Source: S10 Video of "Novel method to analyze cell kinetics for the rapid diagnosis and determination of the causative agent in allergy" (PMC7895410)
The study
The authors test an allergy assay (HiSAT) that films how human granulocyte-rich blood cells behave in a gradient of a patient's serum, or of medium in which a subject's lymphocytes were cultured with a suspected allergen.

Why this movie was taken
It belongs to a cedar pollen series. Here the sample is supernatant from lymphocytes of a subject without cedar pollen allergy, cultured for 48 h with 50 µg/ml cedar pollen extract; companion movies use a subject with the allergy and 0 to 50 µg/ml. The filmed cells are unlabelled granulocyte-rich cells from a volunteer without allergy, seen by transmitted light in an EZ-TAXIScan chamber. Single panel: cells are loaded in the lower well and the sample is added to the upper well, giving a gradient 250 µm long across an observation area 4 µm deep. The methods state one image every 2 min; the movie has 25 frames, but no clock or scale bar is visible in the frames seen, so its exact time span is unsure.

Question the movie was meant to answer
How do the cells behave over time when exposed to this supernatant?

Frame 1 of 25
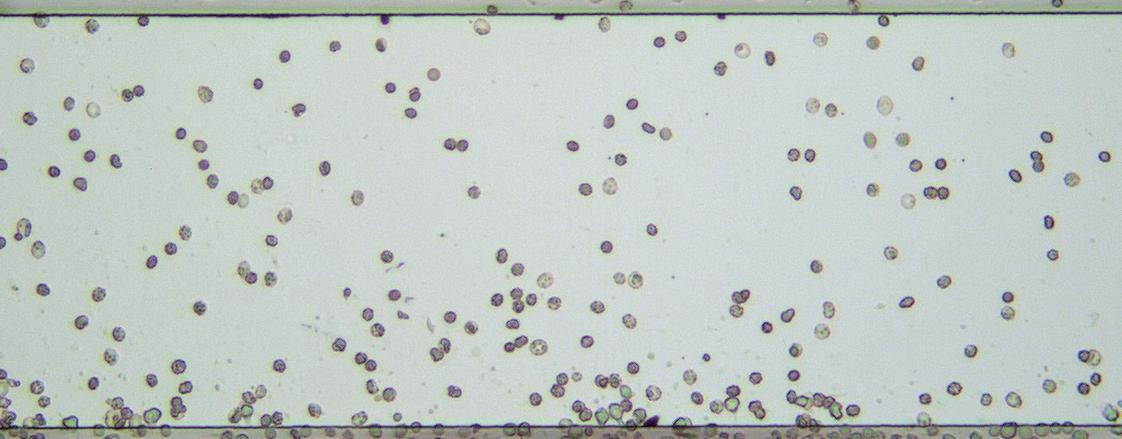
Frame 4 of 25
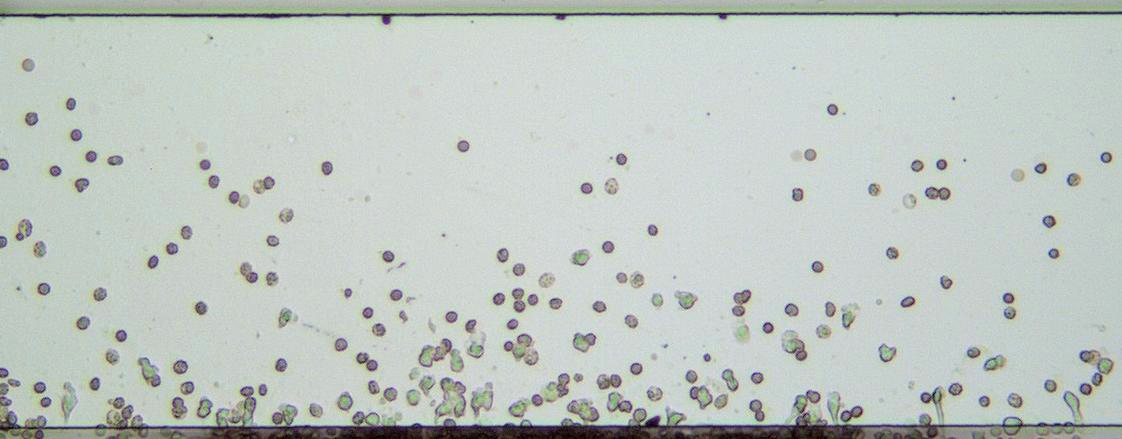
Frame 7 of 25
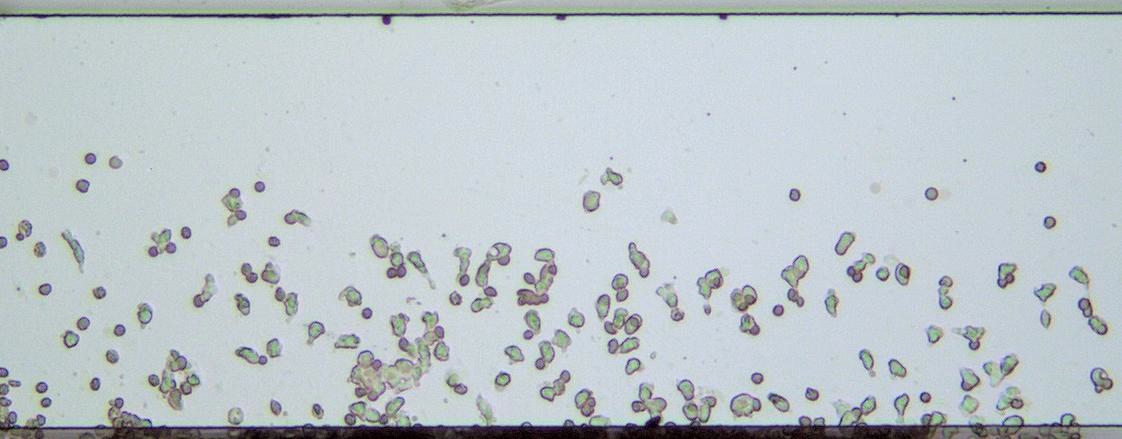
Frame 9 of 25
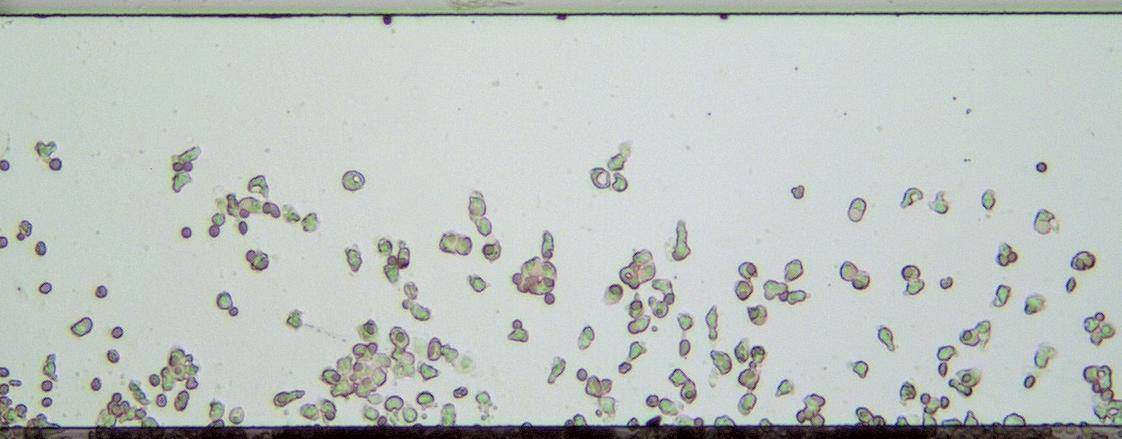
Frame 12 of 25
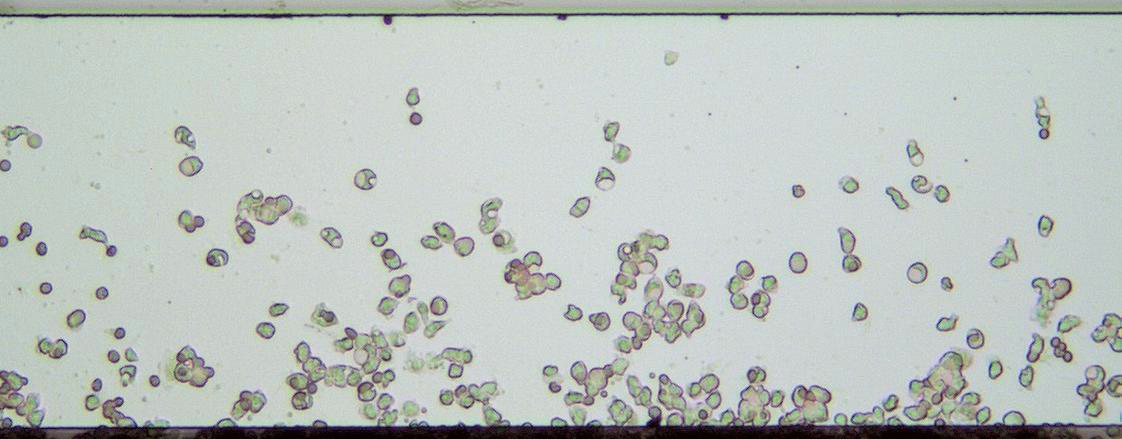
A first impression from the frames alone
Red cells are lost as a wave from the sample side before granulocytes arrive. Seen: isolated compact round cells disappear first nearest the sample well, then progressively deeper, some fading to pale discs in place while close neighbours stay dark. This happens where no granulocyte has yet arrived. The notes report that red cells persist in the companion movies. Inference: a diffusing lytic agent in this supernatant, such as mismatched isoagglutinin plus complement, low osmolarity or another haemolysin. If so, the assay result for this subject may partly report donor incompatibility or sample chemistry rather than allergy. The agent is unknown.

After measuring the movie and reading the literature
Red cells vanish in a wave, one sample
In one film of an allergy test, 34 of 36 leftover red-cell-like bodies nearest the sample faded by the fifth frame, against 2 of 131 in five other films, which suggests, without proving it, that something in this sample burst the test donor's red cells.

What cannot be settled from this film comes first: no test of haemoglobin release, osmolarity, heat-inactivated sample or blood group exists, so the agent is unknown and lysis is inferred from appearance.

The filmed granulocyte layer carries small, round, dark bodies that look like red cells. In S10 they vanish in order from the sample well. Within 80 µm of that wall, 34 of 36 are gone by frame 5; at 80-120 µm 11 of 25, and at 120-165 µm 1 of 18. Depth and loss frame correlate at 0.82. Each body keeps nearly all its contrast, then loses it within one frame interval, leaving on average a pale disc for one frame. Neighbours stay put and drift is a few pixels. Forty-three of 76 losses had no granulocyte within 12 µm; the other 33, mostly deeper, may be partly granulocyte work. The claim "before granulocytes arrive" therefore holds best in the upper third (26 of 36).

In S1, S2, S6, S8 and S9 together, 2 of 131 such bodies near the sample are lost by frame 5, and early losses show no depth order where enough exist to test. S9 carries the same pollen dose, which argues against pollen as the cause, if the filmed donor was the same.

Granulocytes in S10 clump with red cells, hold dark bodies and later clear vacuoles, and mostly stop short of the sample. Contacts and cup-like indentations also occur in S6 and S9; the excess in S10 is a visual impression, not a count. Lysis with clumping and uptake would suit antibody plus complement, known from bulk tests. Against it, complement should weaken during 48 h of culture. Against low osmolarity, outlines shrink rather than swell, but the speed argument needs the unverified frame interval, and the front fits diffusion no better than constant speed. Another haemolysin remains open.

The searched text does not mention red cells, lysis or matching. Figure 4A's non-allergic panel looks like a different recording, with small dark bodies still near the sample at 40 min. The wave is thus not a fixed property of non-allergic samples as published, and because that run also migrates little, lysis is unlikely to be the main reason for the negative score.

The loss front is real and was found in 1 of 6 movies. Beyond the opened papers, what is new is only seeing it in a chemotaxis gradient. Matched and mismatched washed red cells with fresh and heat-inactivated sample would identify the cause.

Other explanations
1. Low osmolarity or other faulty sample chemistry, about 0.17. For: sample-side start, one sample only. A steady gradient with dose-dependent delay could give the order seen. Against: small solutes should cross 250 µm in about a minute, but that argument needs the unverified 2 min per frame; no swelling before loss; granulocytes stay alive; clumping unexplained.
2. Other haemolysin (microbial product, detergent), about 0.2. For: diffusible, sample-specific. Against: granulocytes are not killed and no bacteria are seen; not excluded.
3. Pollen extract, about 0.04. Against: S9, also labelled 50 µg/ml, 0/21 lost near the sample by frame 5. The filmed donor may differ.
4. Antibody in the horse serum of the medium, about 0.05. Against: common to all cultures per Methods. For: a more sensitive filmed donor is possible.
5. Displacement, flow or defocus as sole cause, under 0.04. Against: static neighbours, one-frame fading in place, 43/76 without contact. For: contact in 33/76, so granulocytes can explain part of the deeper loss.

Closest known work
Nearest opened: PMC9933241: IgM red cell antibodies cause lysis, phagocytic loss and eryptosis in parallel, depending on titre, temperature and complement. Same: lysis and opsonisation together. Differs: bulk tests on known cold agglutinin sera; no film, gradient or granulocytes.
PMC7257204 (opened): anti-A IgM/IgG with complement C3 cause uptake of A1 red cells. Same: blood-group antibody plus complement. Differs: monocytes, flow cytometry, known serology.
PMC9834606 (not opened, abstract): neutrophils containing red cells in cold agglutinin disease. Differs: patient smear.
PMC12920795 (not opened, abstract): flow-chamber imaging of osmotic lysis. Differs: deliberate hypotonicity.
PMC8163758, PMC9630475 (not opened, abstracts): EZ-TAXIScan neutrophil chemotaxis; no red cell lysis in the abstracts.
Left as new: only a filmed loss front in a chemotaxis gradient, in one sample of one allergy assay; agent unknown.

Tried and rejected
Drift, splices, defocus: too small or absent. Compact-object counts by depth agree with the traces but miss merged cells. Diffusive against constant-speed front: not separable. Swelling before loss: not found; outlines shrink. Granulocyte front depth: failed because the mask catches the upper wall. Matching the 40 min figure panel to S9 frames to fix the frame interval: no certain match, so times in minutes stay conditional. Not done: blinded count of granulocytes with inclusions, and their tracking against those without; no calls remained.

